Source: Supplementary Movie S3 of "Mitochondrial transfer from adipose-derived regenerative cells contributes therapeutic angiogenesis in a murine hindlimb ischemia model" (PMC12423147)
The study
The authors implant adipose-derived regenerative cells (ADRCs, from mouse subcutaneous fat) into ischemic mouse hindlimbs, and coculture them with endothelial cells or macrophages to study how the cells interact.

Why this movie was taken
It is a live view of ADRCs with primary mouse peritoneal macrophages, cocultured directly (the methods give 1 ADRC to 10 macrophages) and filmed after 12 h of hypoxia. Before mixing, ADRC mitochondria were labelled with MitoTracker Red and macrophage mitochondria with MitoTracker Green; overlap looks yellow or orange. Single panel, spinning-disk confocal, 100x oil objective, one image every 5 min according to the caption. The printed clock runs from about 0:00:16 to 4:00:16 (h:min:s). Scale bar 10 µm. The authors' labels "Macrophage" and "ADRC" and two white arrows appear in the opening frame; other cells are unlabelled. Some frames are repeated.

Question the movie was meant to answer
How are the red and green mitochondrial signals distributed in the ADRC and the macrophages, and does this change over time?

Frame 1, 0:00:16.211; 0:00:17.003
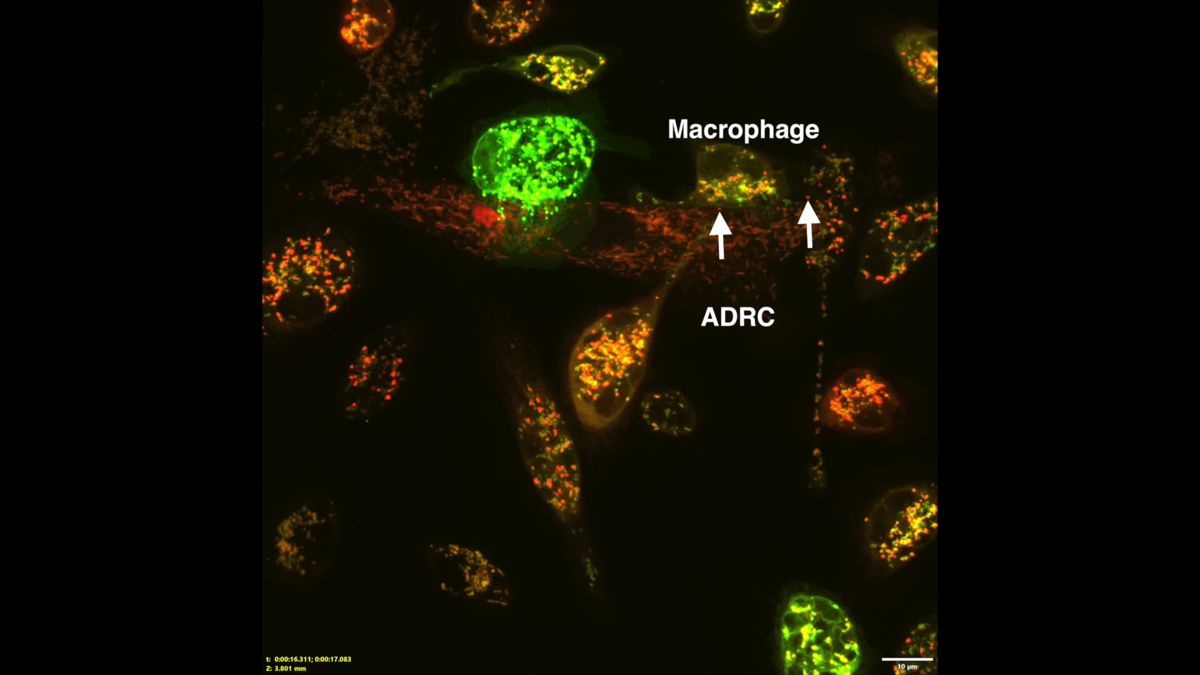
Adipose-derived regenerative cells are stromal cells whose mitochondria form a mobile, branching network. Macrophages are motile phagocytes that can take up material from their neighbours. In other systems, stromal cells pass mitochondria to macrophages through nanotubes [PMC4982045], vesicles or engulfed debris. Here each population's mitochondria were stained before mixing, so the movie asks whether ADRC mitochondria enter macrophages, or the reverse, after hypoxia.

The labelled ADRC lies stretched across the field, its many thread-like mitochondria carrying mainly MitoTracker Red, so return traffic of macrophage label is not evident there. A fainter network at upper left, probably a second ADRC, is different: relative to MitoTracker Red, its threads carry about twice the MitoTracker Green-channel signal, which could be acquired dye or mitochondria, or autofluorescence. The labelled macrophage rests against the ADRC's edge with mixed-label puncta gathered on the contact side, and a macrophage below reaches the ADRC with a thin process. One very strongly MitoTracker Green-labelled macrophage overlaps the ADRC, yet MitoTracker Green dominates its puncta.

Most presumed macrophages, even those without visible contact, already contain both labels, so much of the exchange probably preceded filming. Earlier contact or shed vesicles could explain this, but so could dye alone: in other cultures MitoTracker passes between cells without mitochondria [PMC10917768; PMC13030966]. The discrete MitoTracker Red-rich puncta could be transferred mitochondria or engulfed material in lysosomes. No transfer event can be read from one frame.

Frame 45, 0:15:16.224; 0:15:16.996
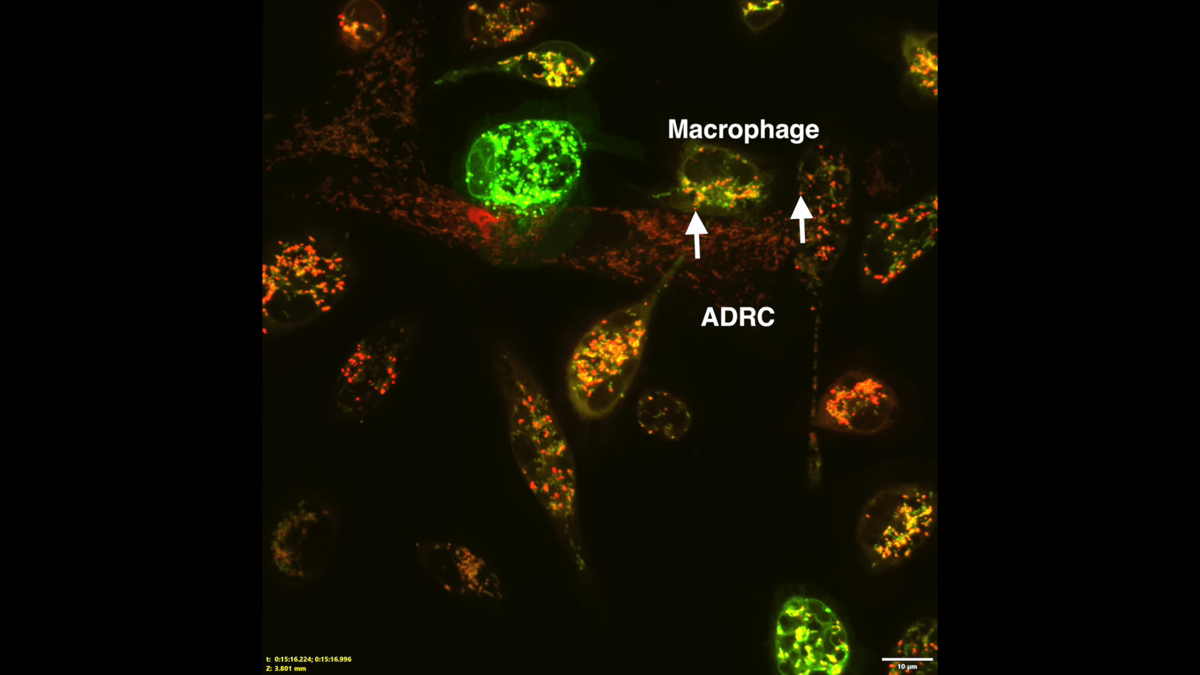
The macrophages keep remodelling around an ADRC that barely moves, and the partition of labels holds in the labelled pair. The labelled macrophage shifts about 2 µm along the ADRC's edge while its short side process shortens. Its mixed-label organelles regroup around a clearer dark area, probably the nucleus, and a strand of them now reaches down to the contact. The arrowed MitoTracker Red-rich punctum lies where this strand meets the ADRC. This could be a mitochondrion being taken up, but sampling every 5 min cannot show whether it left the ADRC or was already in the macrophage.

The macrophage below keeps its process on the ADRC. The strongly MitoTracker Green-labelled one has fewer puncta over the ADRC, without evident gain of MitoTracker Red. The labelled ADRC's network remains thread-like without evident macrophage label, so return transfer is still not evident there. The upper-left network sharpens, probably from a focus change, while its MitoTracker Green-channel share falls by about a third. That signal is fading, probably by bleaching or dye loss, so ongoing delivery of macrophage label is not seen.

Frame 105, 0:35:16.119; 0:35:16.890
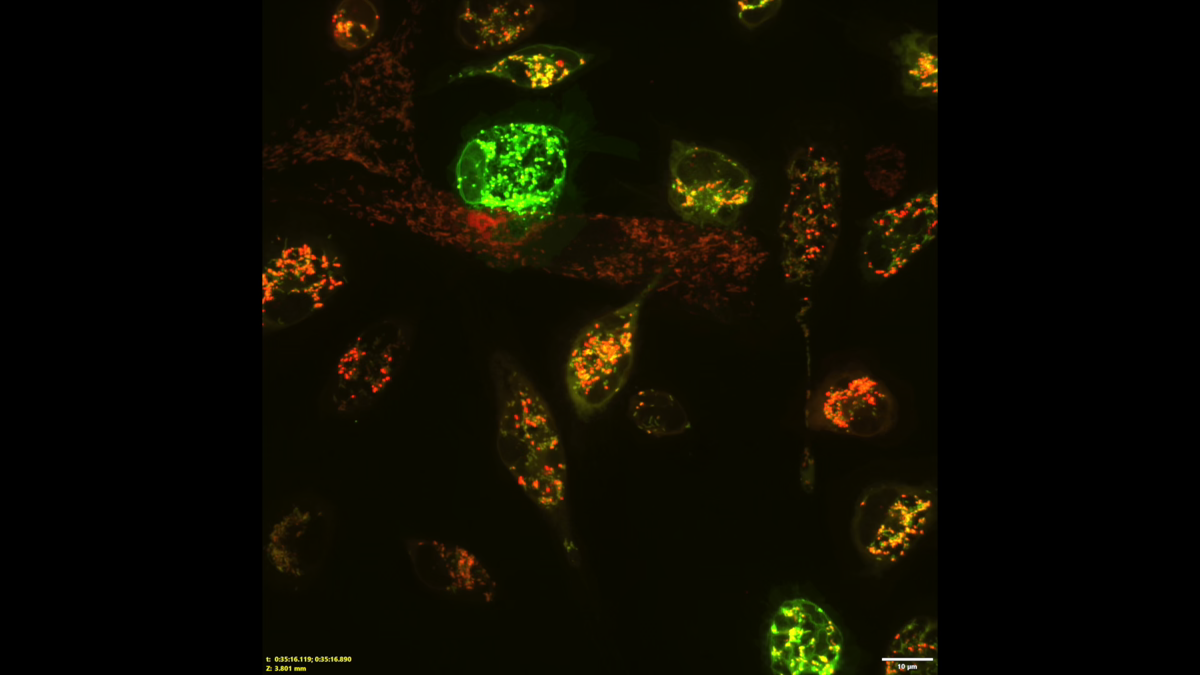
The ADRC is probably drawing in its free end, or at least its mitochondria there. Its network, which reached the elongated macrophage with the long trailing process, now stops a few micrometres short of it, and the gap opens gradually. That macrophage keeps its MitoTracker Red-rich puncta, including ones on the side facing the ADRC, so its signal does not depend on present overlap. A thin unlabelled ADRC margin could still touch it.

The labelled macrophage stays against the ADRC but has lost its side process, and its mixed-label organelles form a compact band between the presumed nucleus and the contact. The strand toward the contact has shortened, and the arrowed punctum now appears to lie in or beside this band. Such inward movement would fit either transport of acquired material or ordinary organelle repositioning; the ADRC source remains unseen. The macrophage below still touches the ADRC, with less overlap. ADRC mitochondria remain threads without evident MitoTracker Green, so the asymmetry persists.

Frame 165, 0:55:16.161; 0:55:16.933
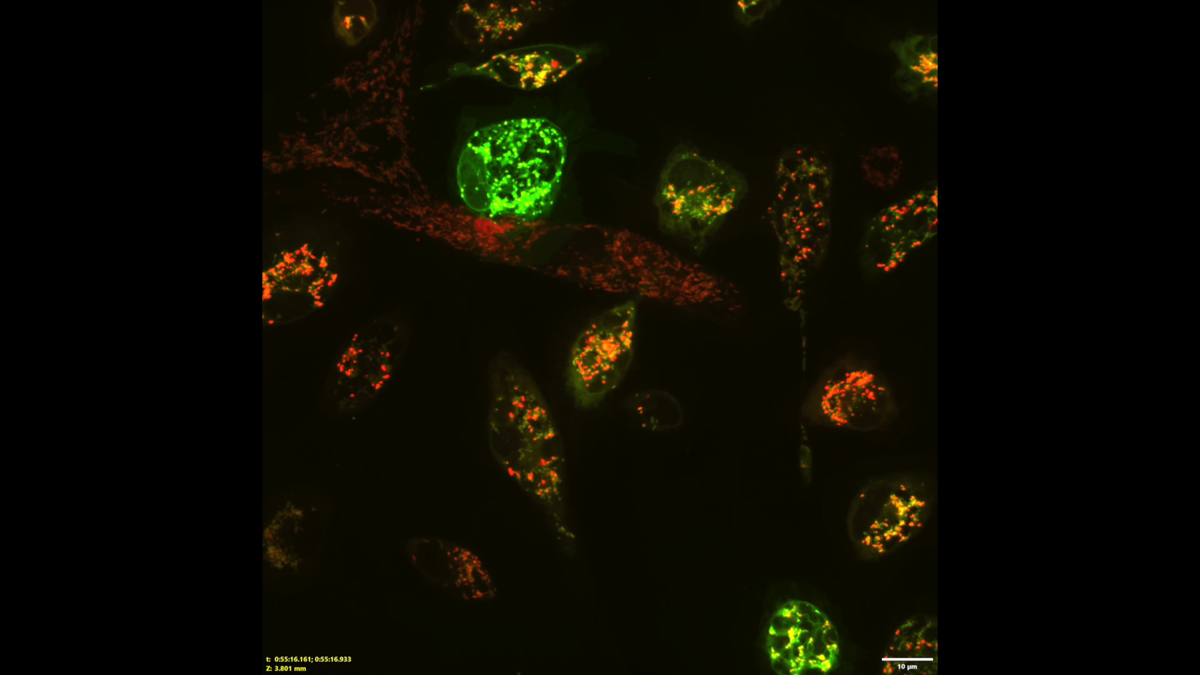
The ADRC is pulling in and narrowing its free end, breaking much of its macrophage contact. Its mitochondria still reached broadly toward the labelled macrophage at 0:40. By 0:45 that side had collapsed into a taper, and it drew in more slowly afterward. This suggests that adhesions released and actomyosin tension pulled the edge in, carrying the mitochondria along. The gap to the macrophage with the trailing process roughly doubles, to about 8 µm.

The labelled macrophage is left a few micrometres from the visible ADRC network, with a short process pointing toward it, perhaps a stretched attachment. Its mixed-label organelles persist and spread out somewhat after separation, so they are internal rather than an overlap artefact. The arrowed punctum can no longer be identified with confidence. The macrophage below shortens its process until only the tip meets the ADRC's edge, with no evident gain of MitoTracker Red. Neither separation visibly moves label, and ADRC mitochondria still lack evident MitoTracker Green.

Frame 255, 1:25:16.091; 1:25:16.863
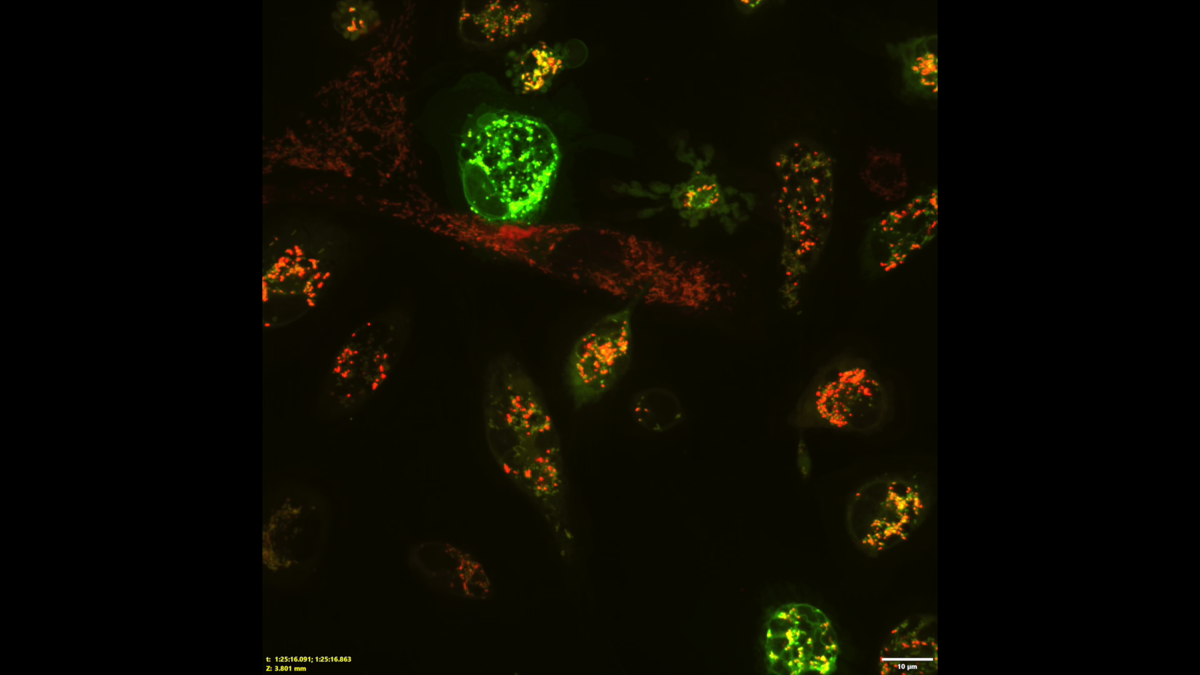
The labelled macrophage is probably dying. By 1:15 lobes appear at its margin, and by 1:20 its body has shrunk around the mixed-label organelles, leaving branched, beaded arms. In other work, apoptotic monocytes form such beaded protrusions and shed them as apoptotic bodies [PMC4490561]. It is not alone: the macrophage above the strongly MitoTracker Green-labelled one has rounded and blebbed by 1:10, and a round one beside the upper-left network is covered in blebs by 1:15. Hypoxic stress or light damage could contribute, and without a death marker, reversible blebbing remains possible. The labelled macrophage's double-labelled puncta now crowd together, so their closer packing should not be read as new uptake.

The elongated macrophage draws organelles out of its trailing process, which thins to a barely visible thread still leading to the distal swelling beside a neighbour. A few label-bearing beads sit at different places along the thread between 1:05 and 1:20, fitting organelle transport within one cell.

The macrophage below re-extends its thin process into the ADRC's edge by 1:20–1:25, where the mitochondrial network is notched. No organelle is seen crossing, and the main ADRC still lacks evident MitoTracker Green.

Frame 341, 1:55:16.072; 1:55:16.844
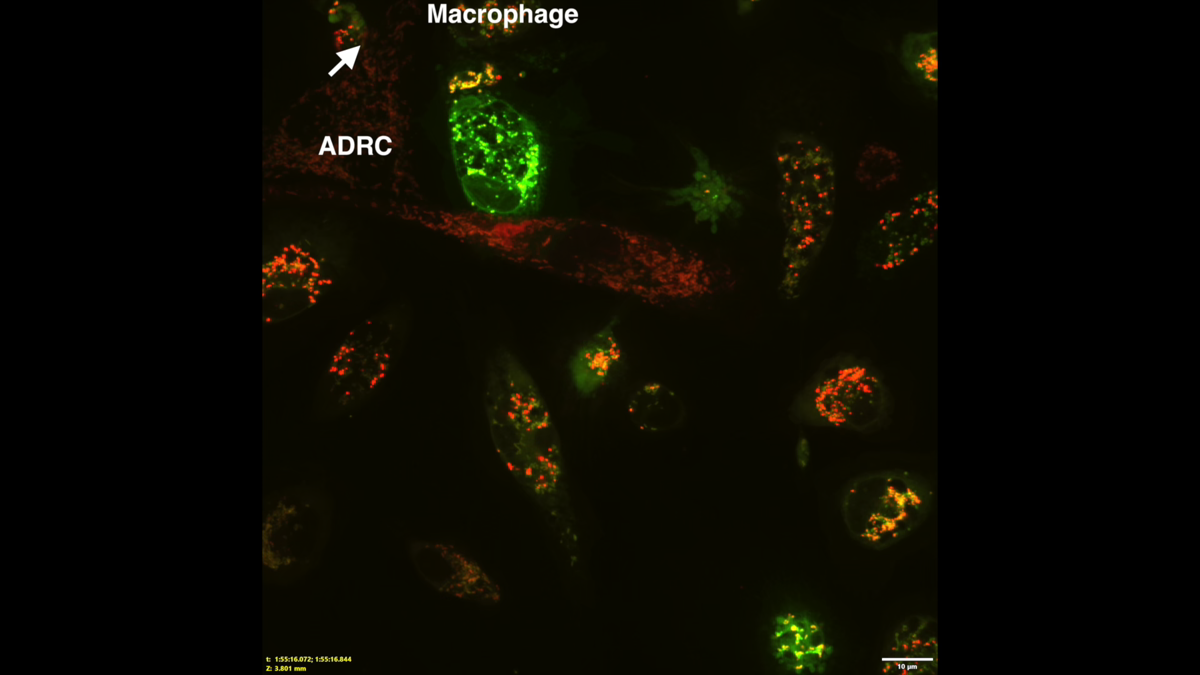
Macrophage breakdown continues and spreads, and the macrophages beside the main ADRC lose their visible contacts. The macrophage labelled at the start draws its beaded arms into compact lobes by 1:35. Its mixed-label organelles dwindle to a few spots while diffuse signal remains, making reversible blebbing less likely. Mitochondrial depolarisation could release dye, although organelles may also have left the focal plane. The macrophage below thins its process and rounds up by 1:55, separated from the ADRC's visible network; its organelles cluster without clear gain. A second strongly MitoTracker Green-labelled macrophage, far from any visible ADRC, shrinks and becomes ringed with lobes between 1:45 and 1:55.

The earlier blebbing macrophage's double-labelled remains shift against the first strongly MitoTracker Green-labelled macrophage, which stretches toward them. This could be early efferocytosis, a route for relaying label between macrophages, but engulfment is not visible.

The authors' labels now mark another pair: the upper-left network, identified as ADRC, and an arrowed macrophage at its edge. That macrophage already held abundant MitoTracker Red-rich organelles at the start and has been covered in blebs since about 1:10. The puncta that sharpen beside the contact from 1:40 are therefore probably its own contents coming into focus as it deforms; uptake is possible but not seen. Main-ADRC mitochondria still lack evident MitoTracker Green.

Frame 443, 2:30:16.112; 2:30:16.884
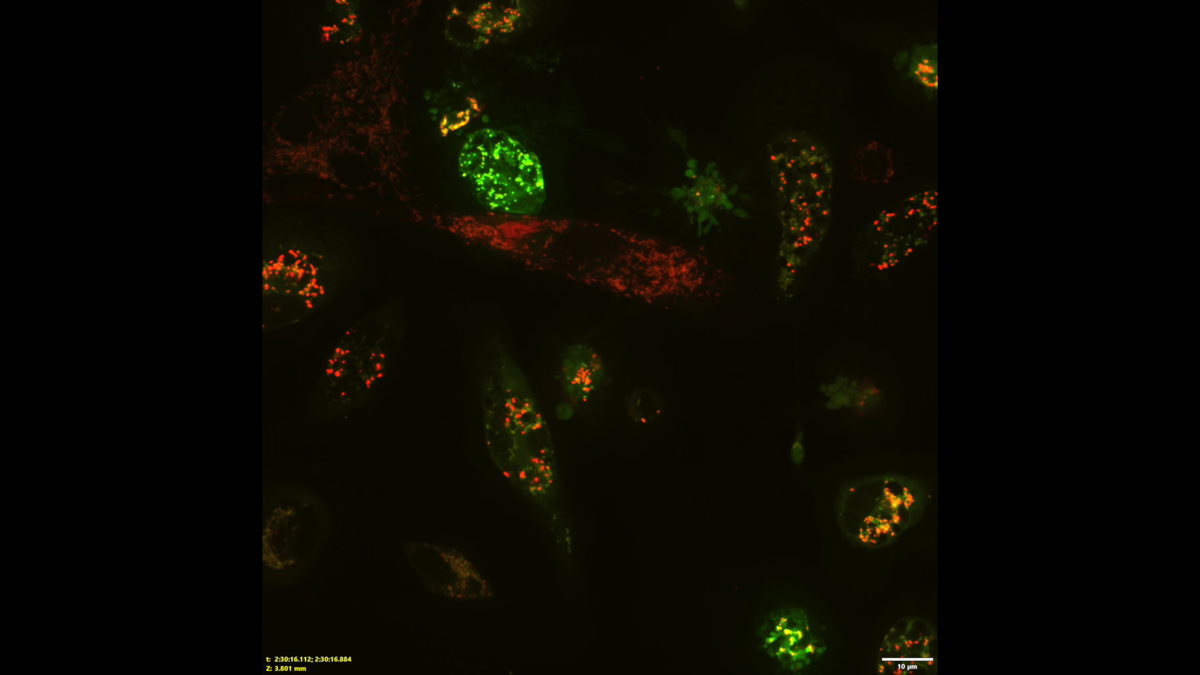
Macrophage breakdown spreads while the ADRC networks stay intact. A MitoTracker Red-rich macrophage with no visible ADRC contact contracts from 2:05, condenses its organelles by 2:20, and is a faint, lobed remnant by 2:30. Death, probably apoptotic, would fit this sequence, so contact with an ADRC is not required for it. The macrophage below the ADRC extrudes a bleb by 2:10 but keeps its mixed-label organelles.

The strongly MitoTracker Green-labelled macrophage compacts from about 22 to 16 µm long between 2:00 and 2:20. Its smooth oval compartment without mitochondria, probably the nucleus, flattens at its base and shifts to the corner against the ADRC. The cell draws back from the double-labelled remains, which stay outside among new vesicles, weakening the efferocytosis suggestion. It gains no evident MitoTracker Red despite staying against the ADRC, so contact alone is not enough.

The elongated macrophage keeps a faint thread to its distal swelling, so the two probably remain one cell.

At the newly marked pair, the macrophage's MitoTracker Red-rich puncta rearrange, but none visibly crosses. ADRC mitochondria still lack evident MitoTracker Green.

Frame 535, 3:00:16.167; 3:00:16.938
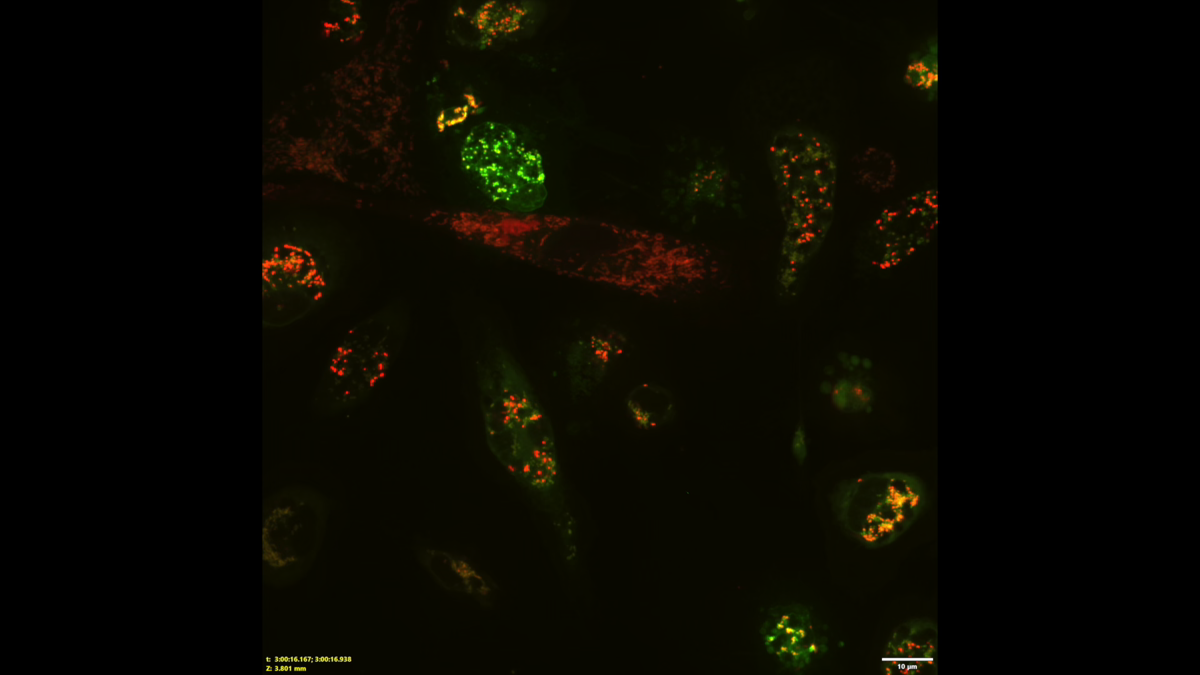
Dying macrophages are now probably losing membrane integrity, as in secondary necrosis. The macrophage labelled at the start keeps its lobes until about 2:50, then by 2:55 most of its diffuse signal has faded, exposing a few MitoTracker Red-rich puncta. Some focal drift could add to the fading. The macrophage below the ADRC dims and loses its bleb between 2:30 and 2:40, while its mixed-label organelles shift to one side. The MitoTracker Red-rich remnant breaks into vesicles around a rounded body. Such debris could spread both labels without live transfer, although no neighbour is seen taking it up.

A small round cell near the macrophage below shows a crescent of mixed-label organelles from about 2:40; organelles entering the focal plane explain this more simply than uptake.

The strongly MitoTracker Green-labelled macrophage lets its mitochondria-free compartment, probably the nucleus, bulge out beside the ADRC, while the mitochondria pack into the rest of the body without evident MitoTracker Red gain. The ADRC stays spread with a thread-like network, and still without evident macrophage label.

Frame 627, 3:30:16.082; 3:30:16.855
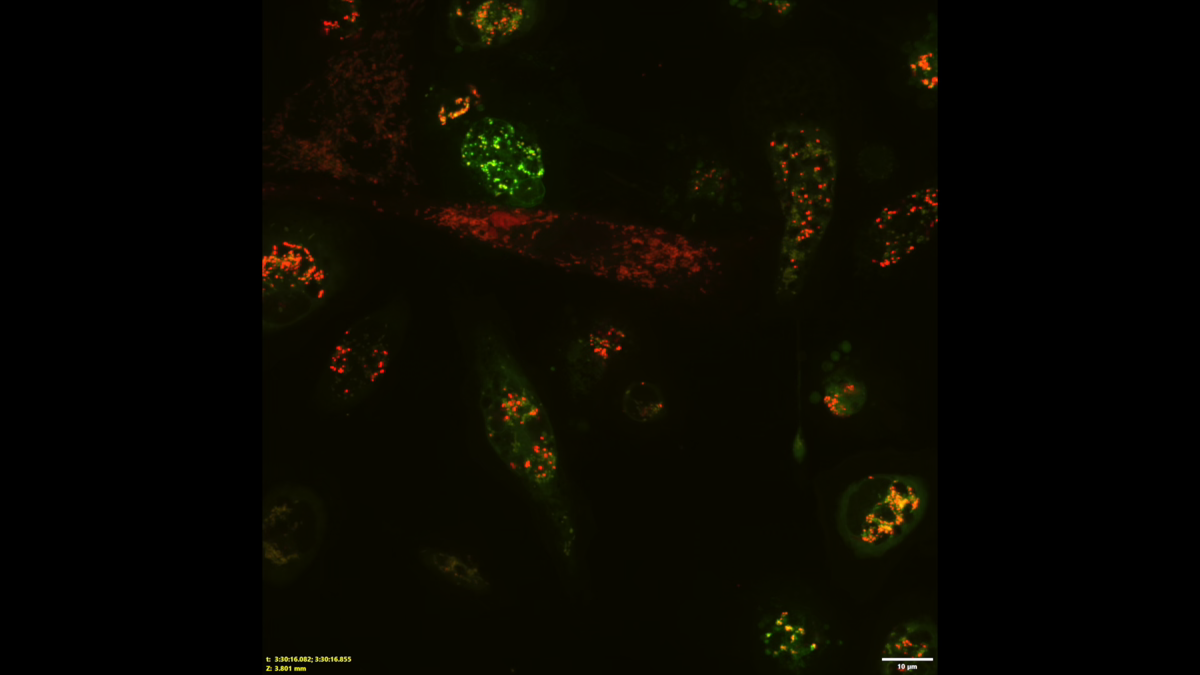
Most surviving cells are holding still now, while the main changes come in dying or compromised cells, so late shifts in label need no new transfer. The small round MitoTracker Red-labelled cell beside the elongated macrophage pulls its mitochondria into a tighter ring by 3:10–3:15. By 3:20 almost all MitoTracker Red is gone, yet a round body of about the same size remains with weak, diffuse MitoTracker Green-channel signal. That body argues against simple loss of focus. Sudden loss of mitochondrial membrane potential, or membrane rupture, probably released the dye within one 5-min interval. This cell showed little MitoTracker Green before, so it could be a rounded ADRC or ADRC fragment rather than a macrophage.

The vesicle-ringed remnant shows the reverse: MitoTracker Red puncta sharpen from about 3:05 without visible ADRC contact. Organelles rolling into the focal plane are likelier than uptake. The small round cell's crescent near the macrophage below fades by 3:25, supporting the earlier focal explanation.

The thread to the elongated macrophage's distal swelling becomes clearer, supporting a continuous process. The strongly MitoTracker Green-labelled macrophage keeps its probable nucleus against the ADRC without evident MitoTracker Red gain. The main ADRC's dense mitochondrial cluster slides about 2 µm away from the far-end network by 3:20. ADRC mitochondria still lack evident macrophage label, and no organelle is seen crossing.

